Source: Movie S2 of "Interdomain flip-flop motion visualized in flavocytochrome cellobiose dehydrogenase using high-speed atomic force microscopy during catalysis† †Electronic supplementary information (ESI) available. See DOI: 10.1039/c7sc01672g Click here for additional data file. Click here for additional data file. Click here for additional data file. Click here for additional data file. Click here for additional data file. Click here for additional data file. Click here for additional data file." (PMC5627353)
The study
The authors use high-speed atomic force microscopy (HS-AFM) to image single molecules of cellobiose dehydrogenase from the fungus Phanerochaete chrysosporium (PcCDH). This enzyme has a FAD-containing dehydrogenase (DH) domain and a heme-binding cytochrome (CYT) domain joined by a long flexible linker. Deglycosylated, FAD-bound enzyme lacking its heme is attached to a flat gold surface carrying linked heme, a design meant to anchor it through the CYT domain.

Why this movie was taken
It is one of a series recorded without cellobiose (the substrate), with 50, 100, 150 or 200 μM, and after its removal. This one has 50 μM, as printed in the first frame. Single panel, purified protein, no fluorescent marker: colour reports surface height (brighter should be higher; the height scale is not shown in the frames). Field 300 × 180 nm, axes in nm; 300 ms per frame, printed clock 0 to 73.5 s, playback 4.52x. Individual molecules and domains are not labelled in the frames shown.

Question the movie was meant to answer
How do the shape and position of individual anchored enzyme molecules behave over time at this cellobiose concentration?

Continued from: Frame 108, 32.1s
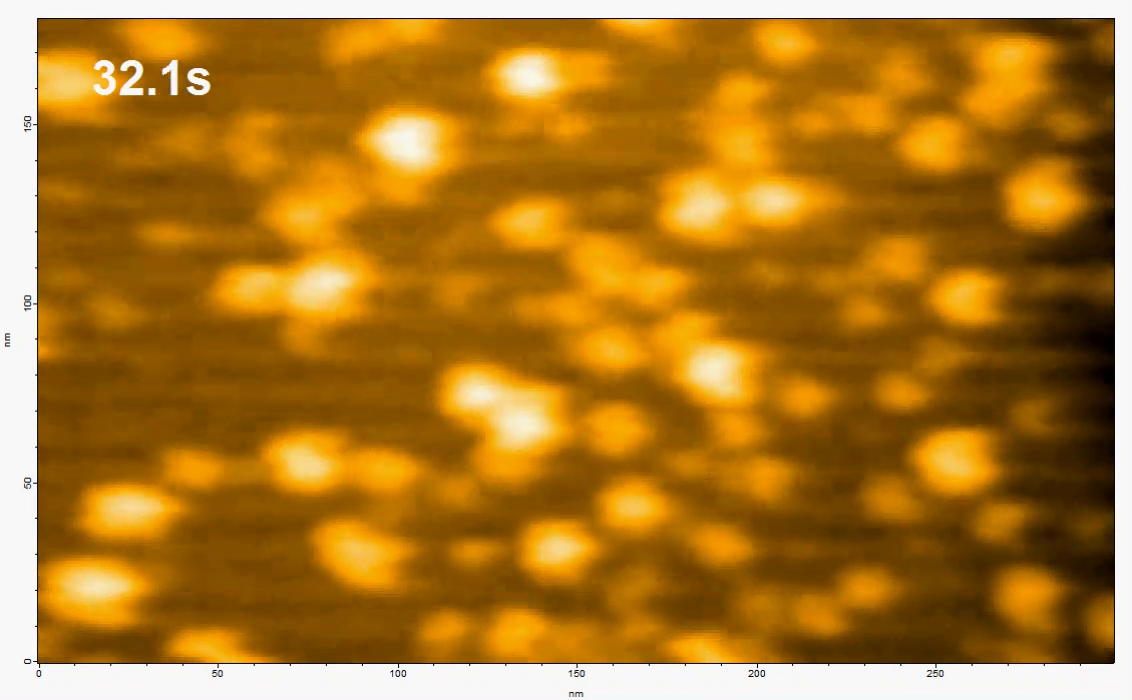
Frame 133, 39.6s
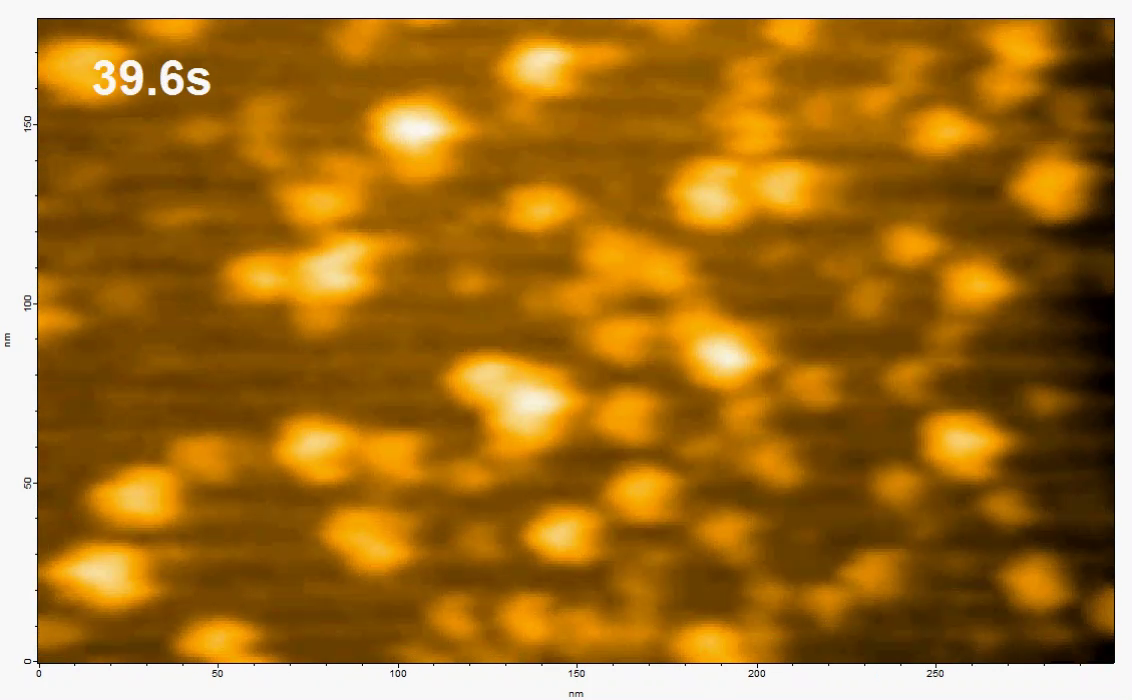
The enzymes remain bound and keep their neighbours for another 7.5 seconds, with no clear detachment, landing or lasting compact-to-extended switch. They shift together by about 3 nm sideways and 4 nm along the slow scan direction, mostly in the second half of the interval. This is drift again, and it brings a mound at the lower edge more fully into the field.

The height change in the two-lobed object did not hold. Its lower lobe is clearly the taller again by about 34 s, with the peaks still about 15 nm apart. The late change at 32.1 s was therefore a brief fluctuation, either a nanometre-scale tilt of one domain or tip noise, not a new conformation.

The medium-height molecule near the sloping edge again has a patch beside it, about 22 nm from its peak at 34.2 s and little more than a faint smear one frame later. At 37.8 s a narrow, bright streak only a few scan lines deep lies against the elongated, lobed mound, yet that mound is whole in this frame and the next. Such streaks can therefore arise without damage to an enzyme, from loose material or from the tip. Either 50 μM cellobiose causes little large-scale rearrangement under these conditions, or turnover uses domain movements too fast or small to resolve; steady shapes cannot tell catalysis from inactivity.

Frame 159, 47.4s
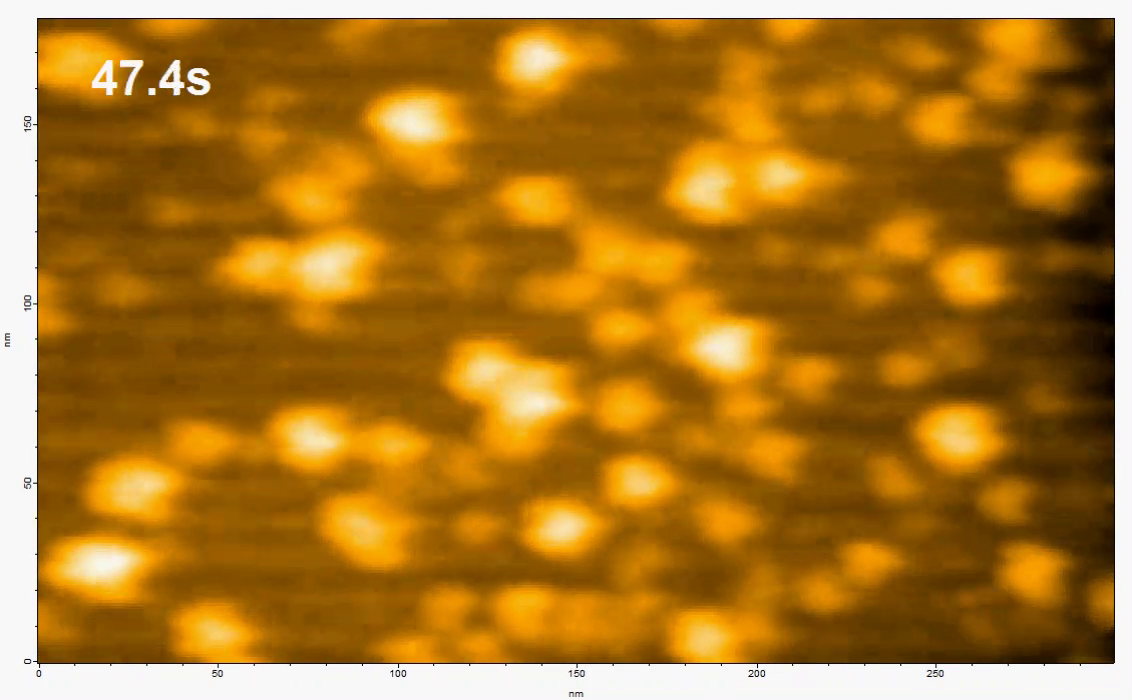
The enzymes stay anchored for these eight seconds, and none clearly detaches, lands or settles into a new shape. They move together by about 2–3 nm along the slow scan direction, which is continued drift. This brings low mounds into view at the bottom edge, so they need not be newly bound molecules.

The tall two-lobed object keeps both peaks, still about 15 nm apart. The cleft between them and the lower lobe's outline sharpen and blur without a trend, so this is no evidence of an enzyme opening. The once-disturbed neighbour also remains intact, more than 35 s after its excursion.

Near the bottom, a low plateau beside one mound grows more distinct. It could be a flexible DH domain lying close to the gold or a weakly held neighbour, but similar patches have come and gone before. At 50 μM, large movements remain rare, whether or not these enzymes are turning over.

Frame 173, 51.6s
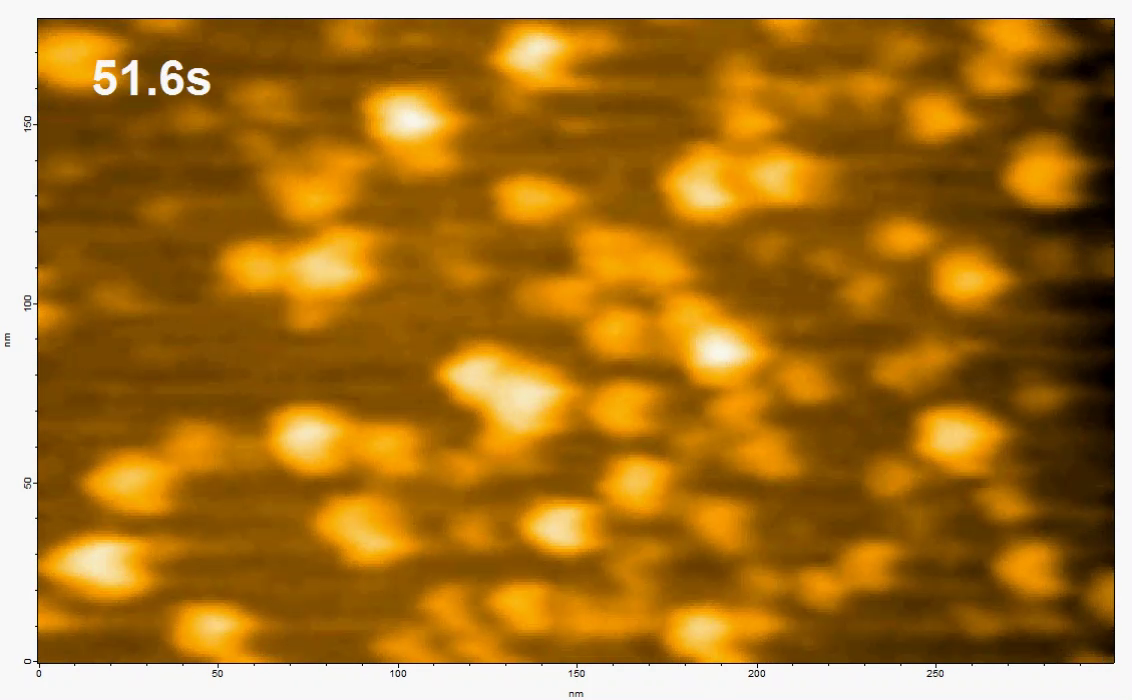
Most enzymes stay anchored in the same arrangement over these four seconds, with no clear detachment or landing. They drift together by about 3 nm, then jump back by almost as much in the last frame, as a scanner wobble would move them. The most persistent change is in one low molecule near a tall, isolated mound. It has had a faint companion about 15 nm away, often linked by a weak bridge, since the first seconds. At 47.7–48 s this outer part moves to within roughly 10 nm and swings to a flatter angle, and the two merge into a low, slanted shape about 25 nm long that is still there at 51.6 s. A DH domain settling closer to its anchored CYT could do this, but so could two neighbours or a loosely held fragment shifting. The single change shows no back-and-forth cycle that could be linked to turnover.

The low plateau near the bottom has become fainter again, which favours flicker over a lasting conformation. The tall two-lobed object keeps both lobes, though its cleft looks shallower. Small notches now appear on the same side of several mounds, so they probably come from tip tracking rather than domains opening in unison.

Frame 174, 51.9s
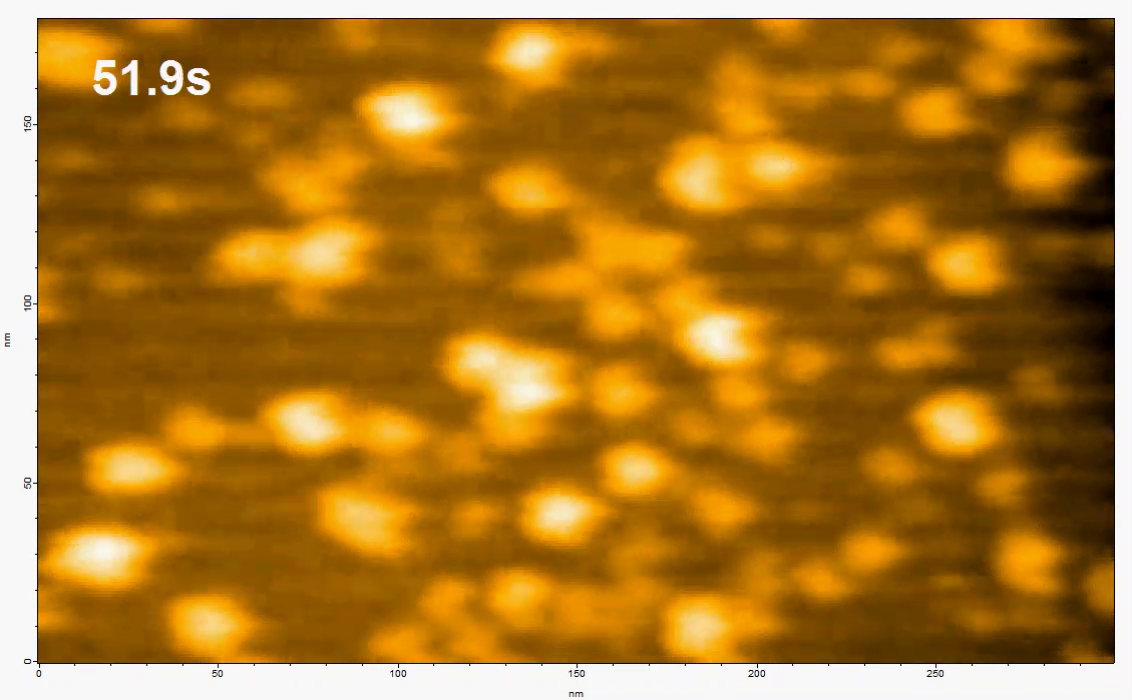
The enzymes stay anchored in this one 300 ms step. Their common displacement is an uneven scan shift: about 4 nm along the slow scan direction through the middle of the field and less toward the top and bottom edges. It reverses and slightly overshoots the jump seen in the previous frame, so the scanner is wobbling rather than the enzymes moving; independent molecules would not swing back together. It also slightly stretches or squeezes outlines, so small shape changes here are not evidence of domains opening or closing.

The low, slanted molecule near the tall isolated mound keeps its extended form, now with two slightly clearer parts. DH lying beside its anchored CYT remains possible, as do two neighbours. The two-lobed object regains a clear cleft, so its shallowing was temporary. Notches smooth out on some mounds while one appears on the tall mound near the middle, supporting a tip-tracking origin. No movement here can be assigned to cellobiose turnover.

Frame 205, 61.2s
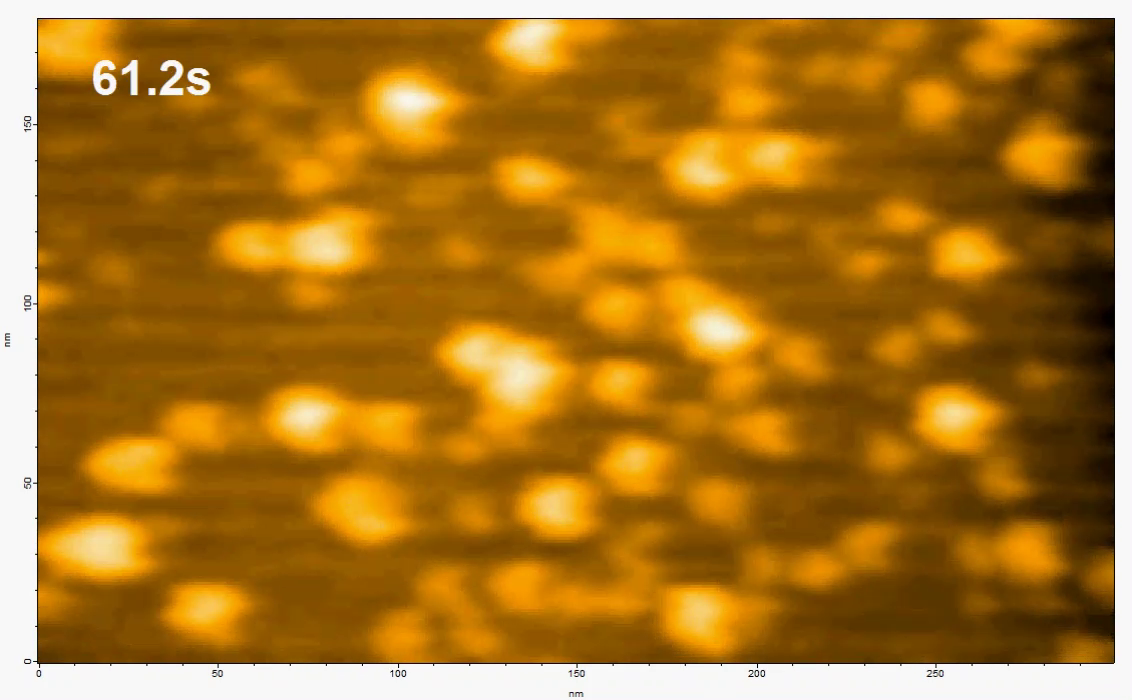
Most enzymes stay anchored, rising together by about 3 nm of drift, but the medium-height molecule near the sloping edge of the background now gives the best candidate so far for a moving tethered part. Patches had visited it before for a frame or two; now they stay for seconds. A low lobe appears at its side at 54.9 s, a separate patch lies 17–22 nm away at 55.5–55.8 s, and by 56.4 s a patch lies below instead. From 57 s a side lobe about 13–15 nm from the main peak is present in most frames, sometimes as a ragged skirt, and is distinct again at 61.2 s. The recurring 13–15 nm position would suit DH on a well-stretched linker, since the domain centres lie only about 3.6 nm apart in a modelled closed CDH (PMC10278072). The patch at 22 nm is harder to explain that way, so a loose fragment or small protein held nearby remains likely, and one irregular sequence cannot be tied to cellobiose oxidation.

The low, slanted molecule near the tall isolated mound proves less stable than it seemed. Its outer part returns to its earlier site about 15 nm away at 54–57 s, then settles at a flatter angle about 13 nm away, separated by a shallow gap at 61.2 s. That fits either a flexible domain or two neighbours.

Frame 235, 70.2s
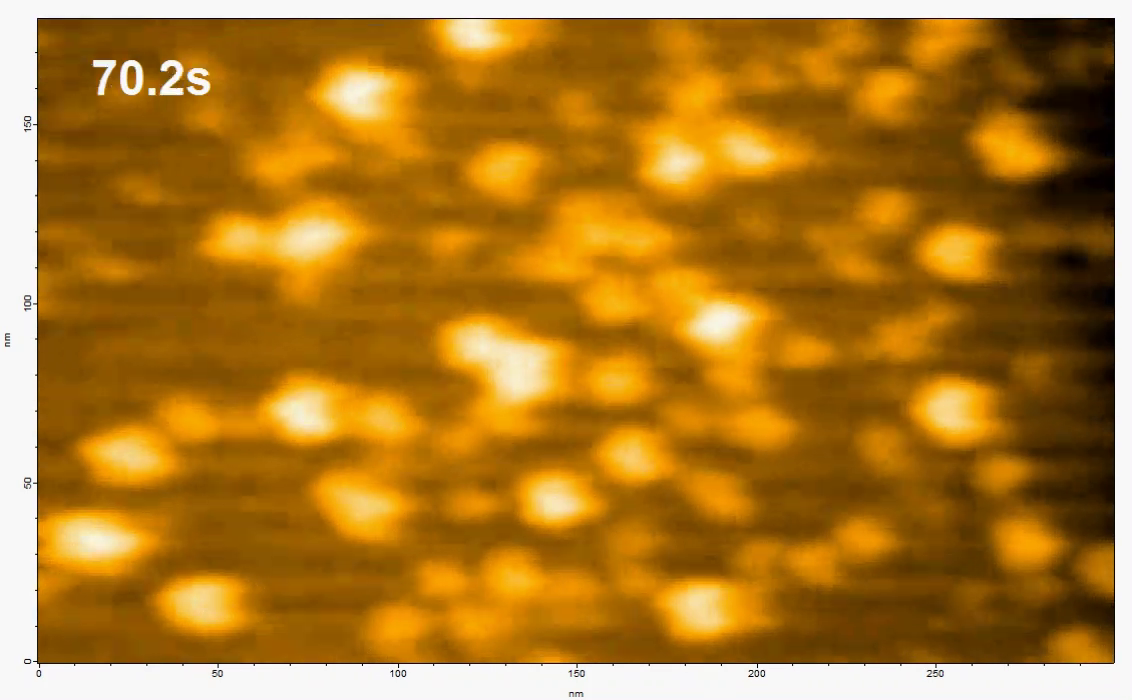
Most enzymes stay bound through these nine seconds, with no clear detachment or landing. They drift together by only 1–3 nm until about 69.9 s. By 70.2 s molecules near the top appear displaced sideways by 13–17 nm, those in the upper third by about 7 nm and those at the bottom hardly at all. This smooth gradient resembles the mid-frame scan shift at 13.5 s, so it is not migration over the gold, and outlines in the upper half are sheared.

The best candidate for a swinging domain keeps its side lobe until 62.1 s. At 63.3–64.5 s a distinct patch instead sits 19–22 nm from its peak, with a clear gap between them, and after that the molecule is compact again with only faint material nearby. The changes are reversible, but a patch that far away and detached weakens the DH-on-a-linker reading and favours a separate fragment or small protein that comes and goes. The low, slanted molecule merges its two parts again by about 64 s and stays elongated. Another low molecule nearby spreads into a ragged, roughly 25 nm form for about one frame at 68.7 s, before the shear appears. The mobile features are still mostly low ones, while tall enzymes keep their forms, and no regular cycle ties either behaviour to cellobiose turnover.

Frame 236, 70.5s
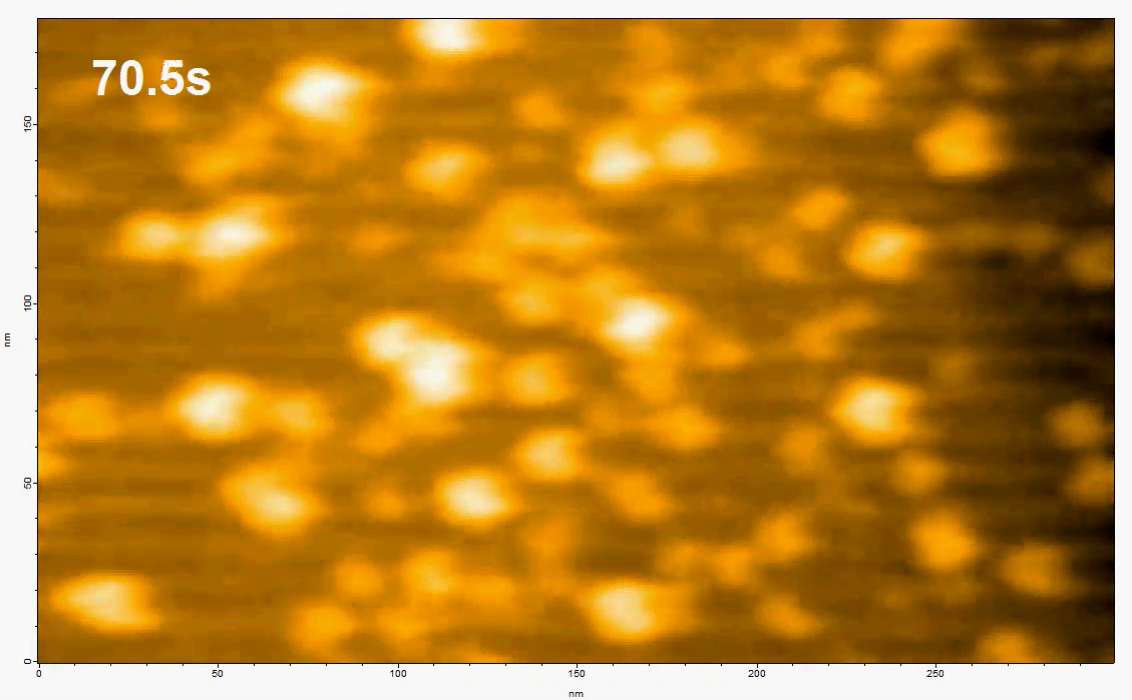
The enzymes stay anchored, and the large sideways displacement in this 300 ms step completes the scan shift that began at 70.2 s. Molecules from the bottom to the middle of the field move together by about 20–25 nm, those in the upper quarter by about 12–17 nm, and those at the very top by only 6–9 nm. The upper ones had already covered part of the distance, so over both steps the total is similar everywhere, as expected if the scan offset changed while the upper part was being drawn. Neighbour spacings survive, which migration over the gold would not preserve.

Several mounds newly exposed at the sloping edge are therefore probably enzymes already bound there, and two lost at the opposite edge need not have detached. The two-lobed object keeps its peaks about 15 nm apart, the candidate for a swinging domain stays compact, and the low, slanted molecule remains elongated. No domain movement tied to cellobiose can be separated here.

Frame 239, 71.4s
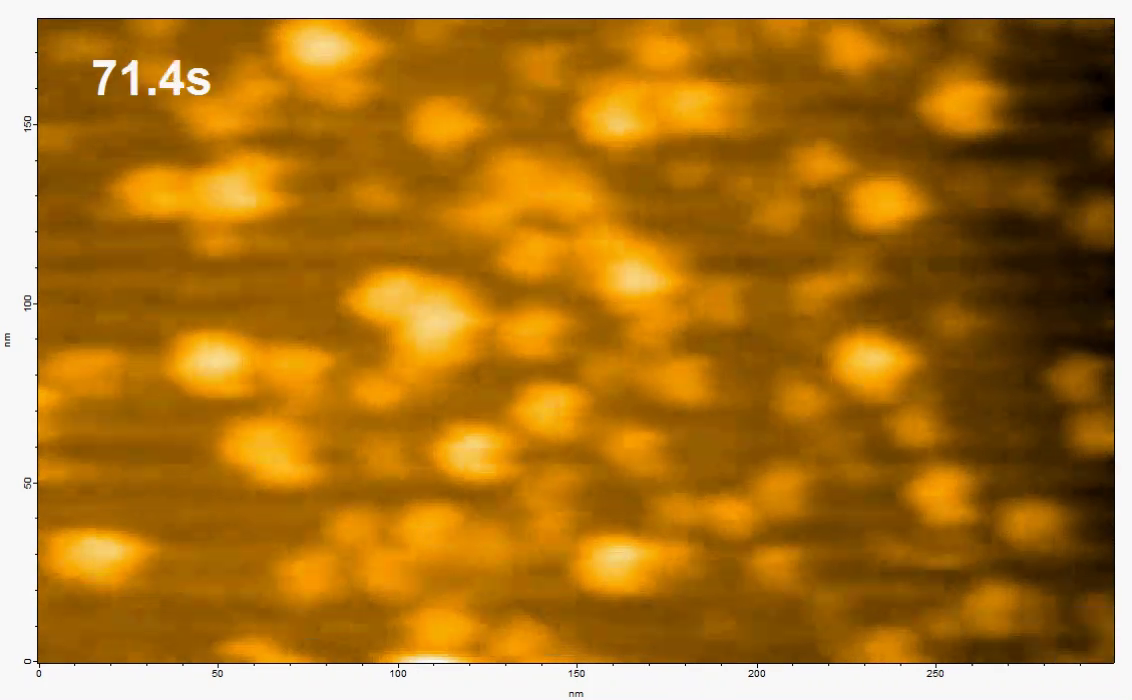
The enzymes stay anchored while a second scan shift, now along the slow scan direction, carries the field over them. They barely move until 70.8 s. At 71.1 s, molecules near the top appear displaced by about 13 nm and those in the middle by 6–8 nm, while those at the bottom have hardly moved. By 71.4 s the total is about 12–15 nm everywhere, with neighbour spacings preserved. Enzymes diffusing independently over the gold would not show this ordered catch-up. The tall molecule lost at the top need not have detached, and the mounds appearing at the bottom are probably enzymes already bound there.

Nearly all molecules also dim together, just as a very tall feature enters at the bottom edge. As with the spike at 12 s, this is probably rescaling rather than collapsing domains. The two-lobed object keeps both lobes, and the low, slanted molecule, though fainter, remains elongated. The shift stretches outlines at 71.1 s, so small DH movements cannot be judged, and nothing here can be assigned to cellobiose turnover.

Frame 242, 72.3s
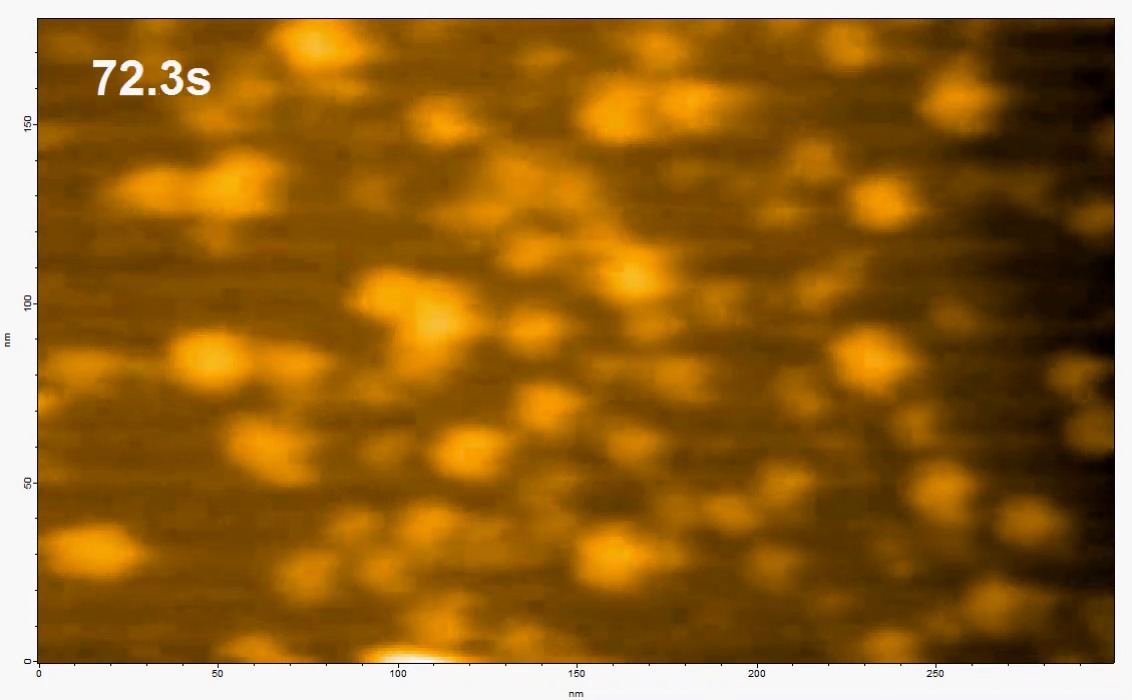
The enzymes settle back to their usual anchored behaviour after the scan shift, with no clear detachment, landing or compact-to-extended switch in these 0.9 s. They share only about 1 nm of drift, so the jumps just before caused no visible lasting displacement on the gold.

Molecules and background dim further together as more of the very tall feature enters at the bottom edge. This supports rescaling rather than collapsing domains. That feature could be an aggregate or loosely held protein, but too little is visible to decide.

The two-lobed object keeps both peaks, and the low, slanted molecule remains elongated. One low mound just below the two-lobed object fades more than its neighbours and is barely distinct by 72.3 s. A DH domain moving away or lying flatter could do this, but the changing contrast makes weak features hard to judge, and similar patches have returned before. Nothing here separates cellobiose-driven motion from flicker.

